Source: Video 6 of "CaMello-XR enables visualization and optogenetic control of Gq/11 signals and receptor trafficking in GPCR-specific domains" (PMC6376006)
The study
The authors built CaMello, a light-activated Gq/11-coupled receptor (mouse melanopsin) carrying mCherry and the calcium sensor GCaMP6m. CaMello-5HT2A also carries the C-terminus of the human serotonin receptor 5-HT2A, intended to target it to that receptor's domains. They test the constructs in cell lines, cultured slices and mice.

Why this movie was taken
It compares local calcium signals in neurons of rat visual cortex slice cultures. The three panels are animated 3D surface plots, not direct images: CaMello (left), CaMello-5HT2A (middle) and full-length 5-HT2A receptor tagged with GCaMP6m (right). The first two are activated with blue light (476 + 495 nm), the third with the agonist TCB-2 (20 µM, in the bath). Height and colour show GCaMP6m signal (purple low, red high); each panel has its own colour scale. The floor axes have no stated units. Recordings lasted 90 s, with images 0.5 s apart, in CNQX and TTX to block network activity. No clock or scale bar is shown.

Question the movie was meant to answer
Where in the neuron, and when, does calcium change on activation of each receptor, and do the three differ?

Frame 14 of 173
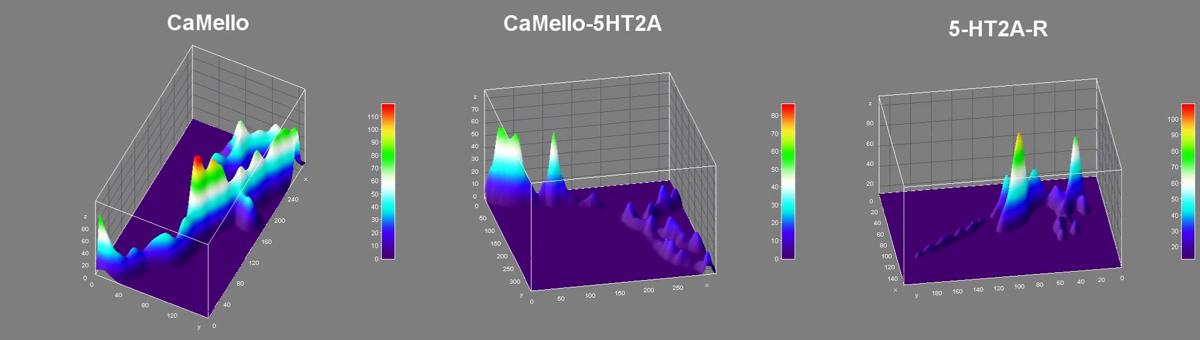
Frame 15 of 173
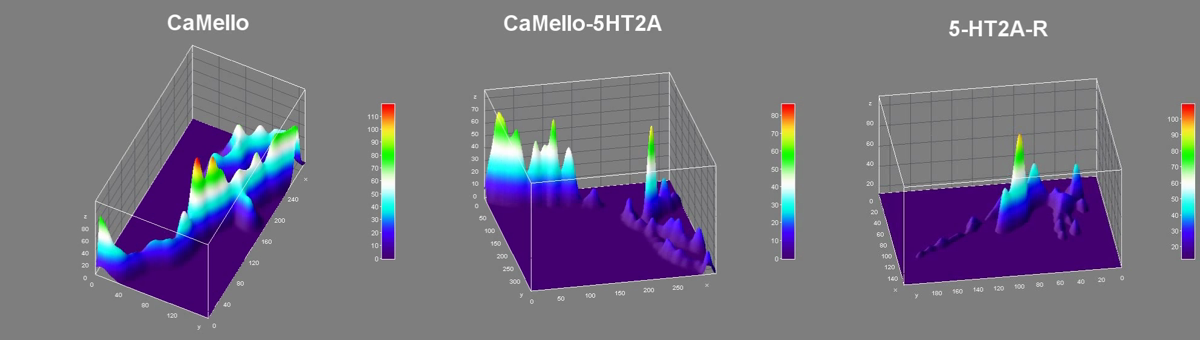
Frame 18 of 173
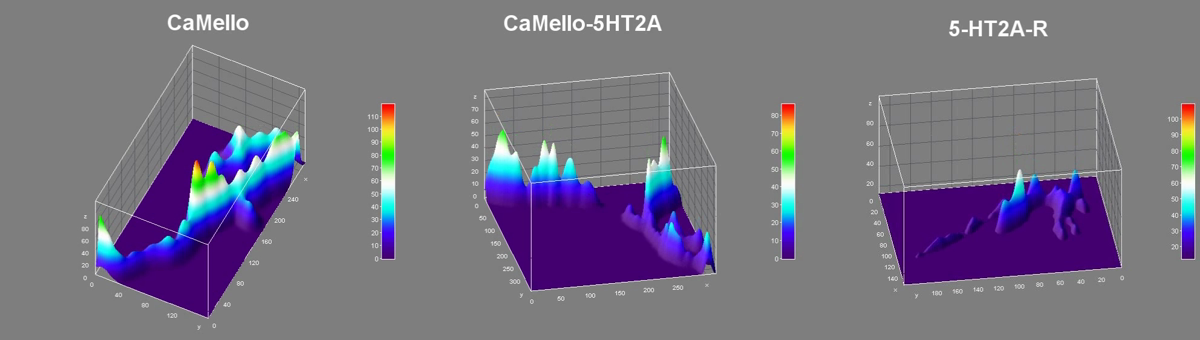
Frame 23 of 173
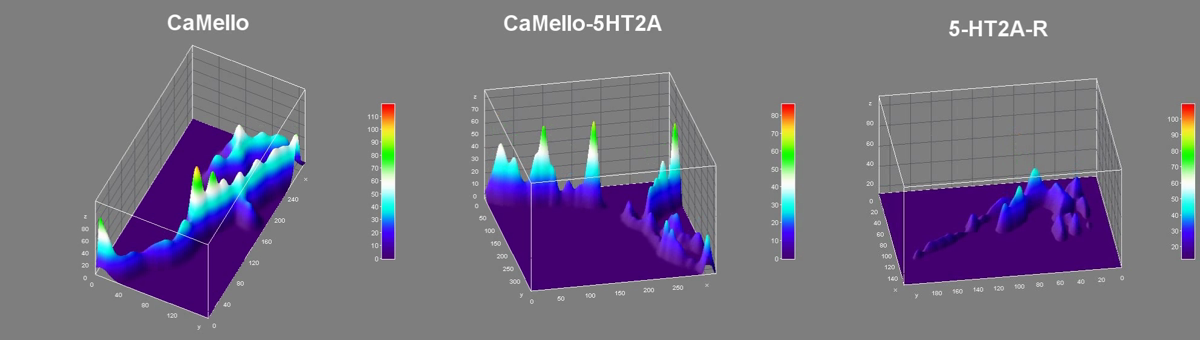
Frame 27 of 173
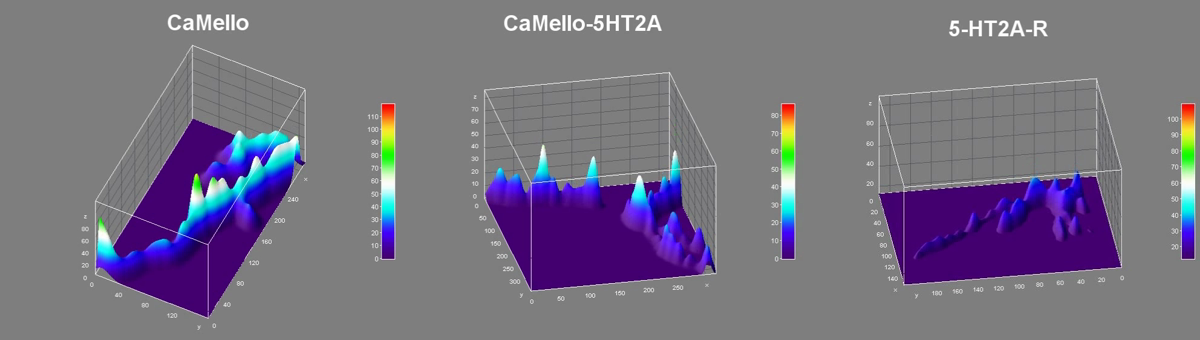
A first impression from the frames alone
Calcium events spread when the two distant sites fire together and stay focal when either fires alone. In the frames, the two sites fire nearly together twice (14-15 and 104-109). Both times calcium broadens at the row end and moves along the rear neurite. When the row end fires alone (55-59), or the rear spot fires alone (77-79, 143), the event stays a narrow peak or lifts only its immediate neighbour. The notes treat shared timing and spread as separate matters; together they suggest a neuron-wide variable, such as IP3 level or membrane potential, that triggers both sites and also sets whether release can propagate. This is inference from two joint and three solo events. The front-dendrite wave (27-42) spreads while the row is fading, so joint firing is not needed everywhere.

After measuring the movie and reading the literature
Wide calcium events coincide once, possibly by chance
In one light-stimulated neuron, two dendrites had unusually wide calcium events together, but only one such pair remains once the whole-cell opening response is set aside, and chance alone would often produce it.

The tests the claim most needs cannot be run here: more cells, longer recordings, and voltage or IP3 measurement. Those that can be run do not support it, with limited power.

The first reader saw two distant parts of a CaMello-5HT2A neuron flare together twice, each time widely, and narrowly when alone. They proposed a neuron-wide variable that triggers sites and licenses spread.

I tested this in the flat recording of the same cell, whose signals match the surface plots frame for frame, along eleven dendrite paths. The widths are mostly as described. In the upper-left dendrite the lone event at frame 55 covers 42 px and the joint one at 103 covers 102 px. In the segment right of and below the soma, lone events at 76 and 140 cover 40 and 29 px; the joint one at 104 covers 75 px and travels. One threshold of six reverses the order in the second segment (32 against 37 px). The joint events are no brighter.

But the first 'joint' event is the cell's opening response to light: all other traced dendrites become active by frame 27. That leaves one joint event. Random time shifts of the two sites produce such a coincidence 14-32% of the time.

A neuron-wide variable should also show elsewhere. While the two sites fire at 103-107, the other traced dendrites are silent. The focal event at 140 has a clear partner in another dendrite; the one at 76 has a marginal one; and a 65 px travelling event at 148-173 has none. Across later events, coincidences are no more frequent than in shifted controls, in this cell or the one 5-HT2A-R cell. Co-activity does not significantly predict extent in either, though medians often lean that way. Simulated common triggers would be detected 92% of the time if strong and repeated three times, but only 40% if single. A rare or weak shared trigger therefore remains possible.

The best reading is variable local release, probably from IP3-sensitive stores since responses need phospholipase C (Fig. 3d); the mechanism is inferred. Abortive and propagating waves are known from IP3-receptor systems. The paper reports puffs and waves with dendrites acting independently, plots these dendrites in Fig. 3b, and shows local responses to endogenous receptors in Fig. 4b. It does not compare timing with width.

What is left as new is one pair of wide, simultaneous events in one cell, which chance may explain.

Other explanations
1. A neuron-wide variable (voltage, IP3) triggers sites and licenses spread: about 10%. For: onsets at 103 and 104, both wide; larger co-active medians, not significant. Against: other traced dendrites silent; no excess coincidence; R focal at 140 while 'up' is active; L2 wide alone. Weak or rare triggering is not excluded. The opening response does have a common trigger, the light.
2. A cause shared by only these two segments (shared input, astrocyte, private coupling): about 10%. Not excluded; rests on one event. CNQX and TTX argue against ordinary fast excitatory drive (inference).
3. Width set deterministically by local state (start site, release-site spacing, store filling): about 10%. For: the wide i event starts near several positions along about 40-85 px, the solo one near 50-60. Against simple refilling: R's wide event follows its shortest gap (28 frames, against 61 and 36).
4. Display or motion artefact: under 2%. The flat movie agrees, drift is subpixel, later peaks are below saturation (200 and 95 of 255).

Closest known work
Nearest: PMC6376006 (opened), same cell: puffs, waves, independent dendrites, events plotted in Fig. 3b. Left over: only the one-pair comparison of width with distant co-activity, which is not statistically supported.
PMC4300085 (passages read): model of abortive versus propagating IP3-receptor waves set by release-site spacing and pump strength; cites Xenopus oocyte work where raising IP3 turns abortive into propagating waves. Same: variable reach. Differs: no neuron, no two distant sites.
PMC4288706 (passages read): puff-to-wave transition in a one-cluster IP3-receptor model. Differs likewise.
PMC6045568 (abstract opening only): conditions for dendritic waves by ryanodine receptors.
PMC7253181 (abstract opening only): global IP3 signals begin with puff flurries.
No paper found on spread conditional on distant co-activity; only open papers were searched.

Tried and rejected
Surface-plot artefact: rejected by the flat movie. Brightness as the cause of the wide i/R events: rejected for these, though extent follows brightness overall (rho=0.77; 0.70), partly because of the fixed threshold. Simple refilling: rejected for R by event gaps. Co-activity predicting extent: no significant effect in either cell; in the 5-HT2A-R cell neighbouring h1/h2 neurites often fire together, so they were merged for the coincidence test. Positive controls: the kymographs show the opening response and the frame 104-112 wave; injected triggers are detected in 33-92% of simulations. An event count for CaMello (Video 3) failed as a measure: it gave 0.33% of pixel-frames, between the other two cells (0.22%, 0.75%), so I draw nothing from it. Could not be done: voltage, IP3 or more cells.

